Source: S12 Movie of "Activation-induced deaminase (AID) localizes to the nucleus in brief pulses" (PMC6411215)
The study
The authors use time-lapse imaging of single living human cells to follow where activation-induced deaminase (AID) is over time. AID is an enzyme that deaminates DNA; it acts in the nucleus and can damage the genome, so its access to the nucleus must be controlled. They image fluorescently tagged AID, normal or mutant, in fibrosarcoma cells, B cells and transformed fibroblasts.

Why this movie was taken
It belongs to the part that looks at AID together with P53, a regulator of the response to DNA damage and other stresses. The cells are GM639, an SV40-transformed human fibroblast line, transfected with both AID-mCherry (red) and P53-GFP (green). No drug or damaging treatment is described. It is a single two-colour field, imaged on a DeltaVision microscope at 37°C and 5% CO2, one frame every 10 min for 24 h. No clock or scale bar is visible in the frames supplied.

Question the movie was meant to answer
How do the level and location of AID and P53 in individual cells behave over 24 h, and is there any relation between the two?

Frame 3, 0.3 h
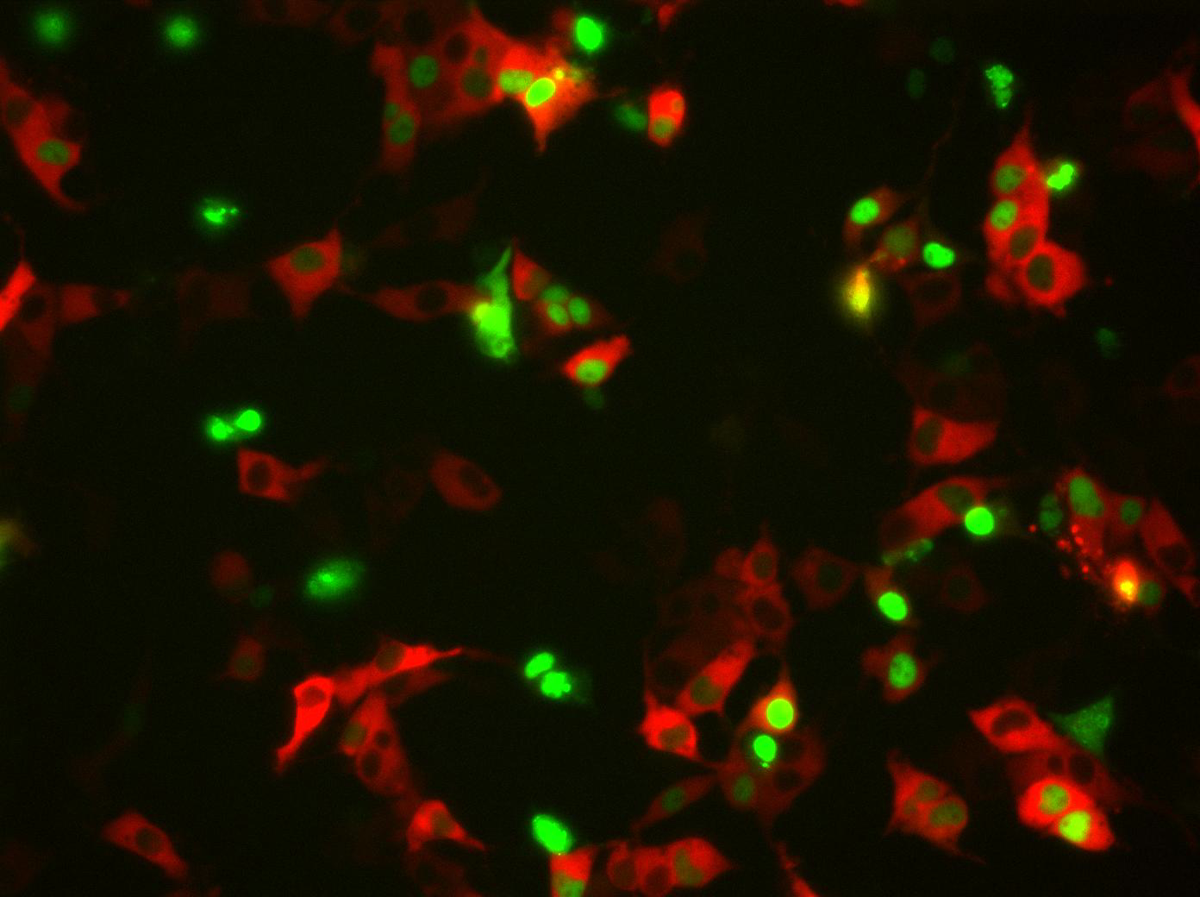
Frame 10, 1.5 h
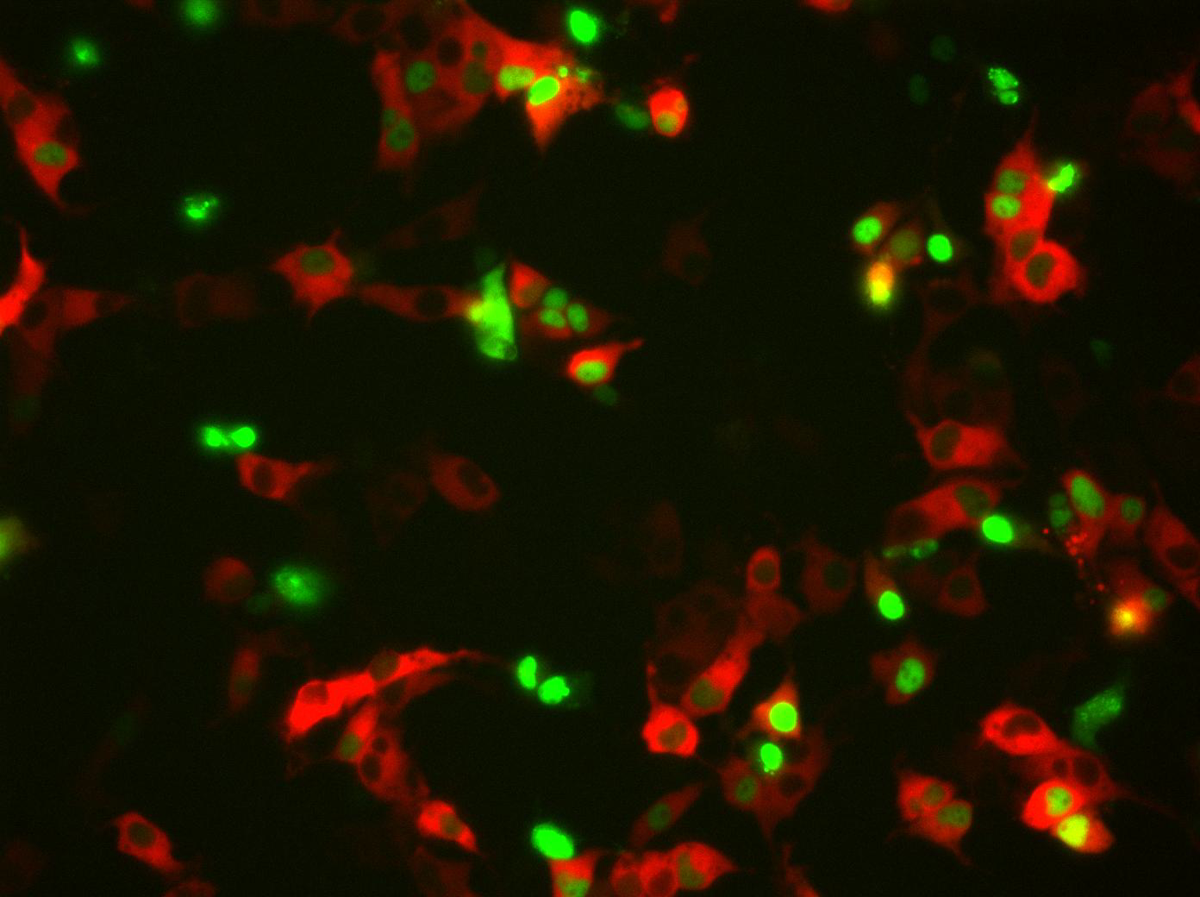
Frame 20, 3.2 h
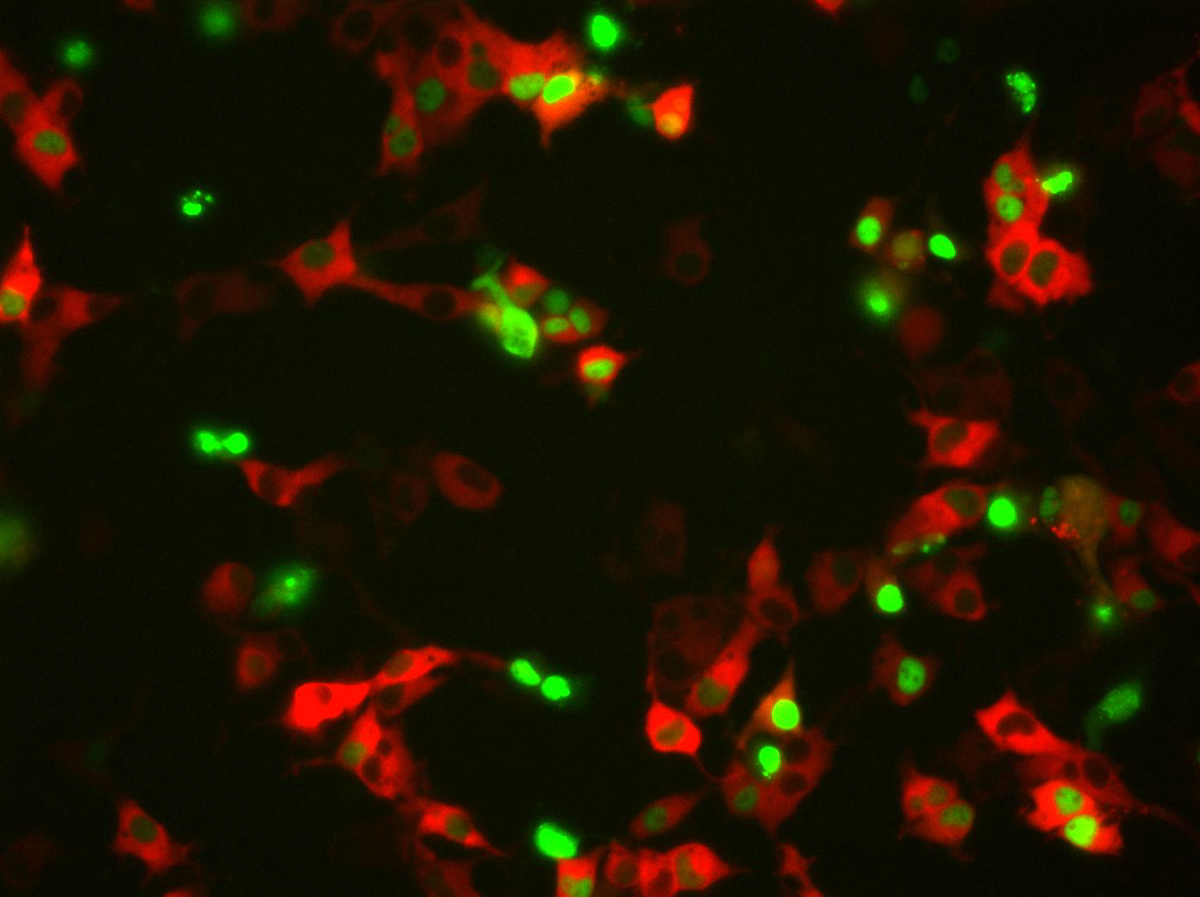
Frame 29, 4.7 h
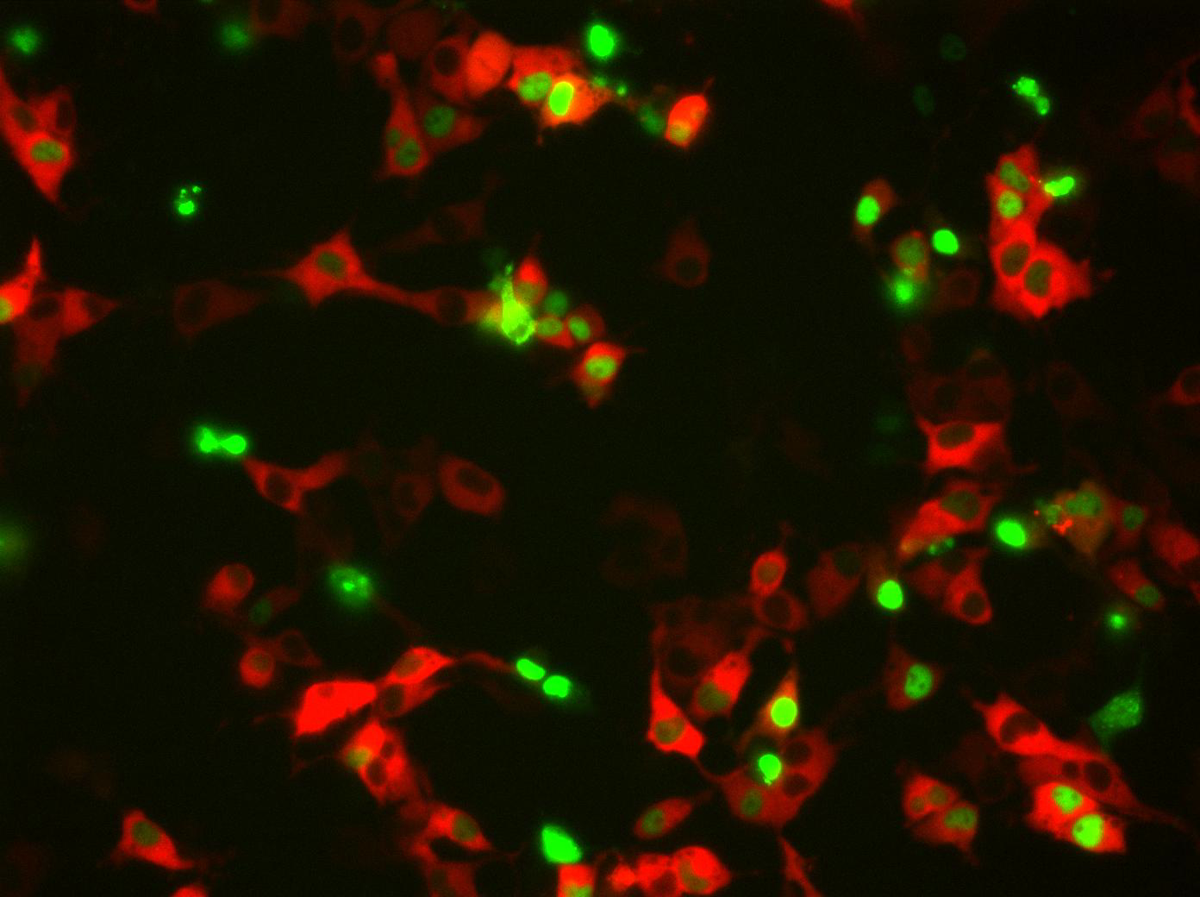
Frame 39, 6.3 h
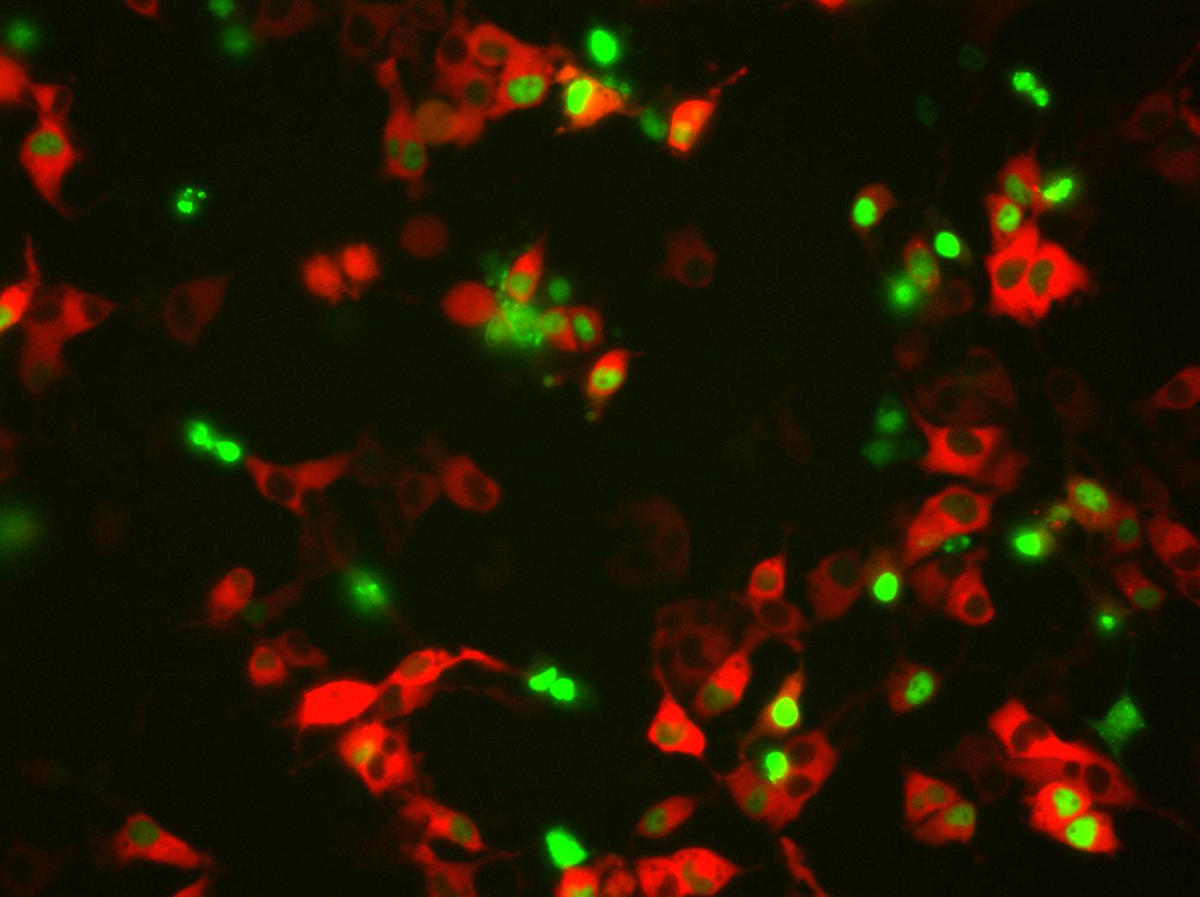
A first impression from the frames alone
Abrupt two-way mixing of AID and P53, with AID exclusion restored before P53 returns to the nucleus. Seen: P53-GFP is nuclear within AID cytoplasm until 2.8 h. At 3.0 h both proteins fill the cell and a process, and nuclear P53 falls sharply. AID is excluded again by about 3.5-3.7 h, but P53 re-concentrates only from about 4.0 h. The cell stays spread. Inference: simultaneous entry and escape within one 10 min interval fits rupture and repair of the interphase envelope. A coordinated transport change, or an aborted mitotic entry, could also move both proteins together. The different recovery times of the two proteins are a useful discriminator.

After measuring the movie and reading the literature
AID and P53 briefly mix across the nucleus
In one flat, non-dividing cell the normally nuclear P53 and the normally cytoplasmic AID mixed within 10 minutes and re-sorted at different speeds, as expected if the nuclear envelope tore and resealed, and 6 of 9 AID "pulses" measured in the paper's three example cells show a weaker version of the same two-way exchange.

The test that would settle the cause, an inert nuclear reporter with a rupture marker and labelled chromatin at 1 min intervals, cannot be run on these movies. What follows separates what is seen from what is inferred.

A nucleus keeps P53 in and AID out only while its barrier holds. In one flagged S12 cell that separation fails in both directions. At 2.83 h P53-GFP is nuclear (103 against 4 in the cytoplasm) and AID-mCherry is excluded (ratio 0.38). Ten minutes later the nuclear outline is gone: P53 is 40 in the nuclear position and 27 around it, and AID fills the nuclear area. Total green is unchanged, so P53 moved and was not destroyed. Forty-seven other nuclei did not change comparably. AID is excluded again by 3.33 h; P53 regains its nuclear level only at 5.2-5.5 h. The cell stays spread, keeps one nucleus, accumulates more P53, and dies some 15 h later.

The simplest account is rupture and resealing of the interphase envelope (about 85%). Aborted mitosis and a pore-barrier failure without a tear are less likely but not excluded.

Does it bear on the paper's "pulses"? In its three GM639 example cells I measured nine. Nuclear P53 falls in eight, each below all non-event frames of that cell; cytoplasmic P53 also rises in six; the fall exceeds 10% in four. In S2 one cell loses nuclear CDT1 in 8 of 8 flagged frames, visibly filling its cytoplasm at the strongest.

Other measurements go against a general claim. S12 Cell 1 shows AID entry without P53 loss. Two early S13 pulses lose only about 4% without a clear cytoplasmic rise. Two other S2 cells lose no CDT1 (0 of 4 frames). In S10 nuclear F193A falls in 22 of 52 flagged frames, no more often than in ordinary frames, although its cytoplasmic signal rises more often (33 of 52). Several S13 cells admit AID with little P53 change. So the leak reading is kept for the larger events in the cells counted, not for AID pulsing as a whole.

The paper says P53 rises with pulse initiation; its Fig 6A contains an unremarked dip matching the 30% fall. It reports synchronous F193A loss and lists passive diffusion, but not P53 or CDT1 outflow in what I read. The S12 event is not shown. Fig 6 is the only figure of this experiment; Figs 1-4 and the supplementary figures were not opened.

Transient interphase rupture is well known, so this is a new case of a known kind.

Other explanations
1. Aborted mitotic entry or slippage, about 7%. For: envelope breakdown mixes both proteins. Against: no rounding or division, one nucleus back within 20 min, whereas a dividing cell in the same movie (track 18, frames 31-35) rounds with AID ratio 1.3-1.7 and gives two daughters. Not excluded without labelled chromatin.
2. Coordinated transport change or a transient pore-barrier failure without a tear, about 6%. For: would move both proteins; slow P53 recovery fits weak import. Against: needs AID entry and P53 exit together within 10 min in isolated cells. These movies cannot separate pore-barrier failure from rupture.
3. Stress before death as the cause of a rupture, not an alternative to it: the cell dies about 15 h later, after recovery.
4. Focus, bleed-through or bleaching, under 2%: green is conserved, other nuclei are steady, and red entry would raise green, not lower it.
5. Fusion or overlap, under 2%: the adjacent micronucleated cell kept its green (66 to 67) and the right-hand neighbour stayed separate.
6. Regulated AID pulse (the paper's reading): does not predict P53 or CDT1 outflow, so unlikely for this cell, but still open for pulses with little outflow (3 of 9 paper-cell pulses, and many S10 frames).

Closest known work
Nearest paper actually opened: PMC6411215 (the source). Same: AID entry in brief events, with synchronous loss of the nuclear mutant F193A and passive diffusion named as one option. Different: read as regulated pulses; P53 said to rise; no P53 or CDT1 outflow. What is left as new: the complete P53/AID exchange in one S12 cell, P53 falls in 8 of 9 paper-cell pulses, and CDT1 leakage in one S2 cell.
Not opened, abstract openings only: PMC8657813 (transient interphase ruptures and ESCRT/BROX repair: same kind of event, no AID or P53); PMC13761373 (NLS-GFP time-lapse, multiple ruptures per nucleus); PMC9617480 (lamin C, BAF and cGAS at laser ruptures: the markers missing here); PMC8750110 and PMC11123513 (reviews); PMC4565580 (AID nuclear stability by cell cycle). The original reports of interphase rupture are recalled from memory and were not returned by searches 34, 37 and 38. One search for AID plus rupture found no paper joining them; this is a limited search.

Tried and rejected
- First tracker run gave no output; rewritten.
- Automatic event lists for S12 and S13 include mitoses, dying cells and debris, so no event rate is given.
- S10 pooled test: negative for nuclear loss (22 of 52, against 43% of ordinary frames). Individual positives: track 0 at top left, frame 28, apparently the paper's Cell 1 (54 to 40, cytoplasm 18 to 23), and track 16, frame 59 (83 to 59, 8 to 16). Counter-example: bright track 3, frame 6 (138 to 144). Detection errors and chromatin retention could hide losses; not resolved.
- S2 pooled: 8 of 12 frames fall, all 8 in one cell; 0 of 4 in the two others.
- S13 track 44, not null-tested: AID entries at frames 18, 38, 46, 58; P53 40 to 36, 41 to 38, 40 to 31, 32 to 32.
- S12 event cell as the paper's Cell 1: rejected on position and trace.
- A claim that most AID pulses in general are ruptures: dropped, because S10 and two S2 cells do not support it.

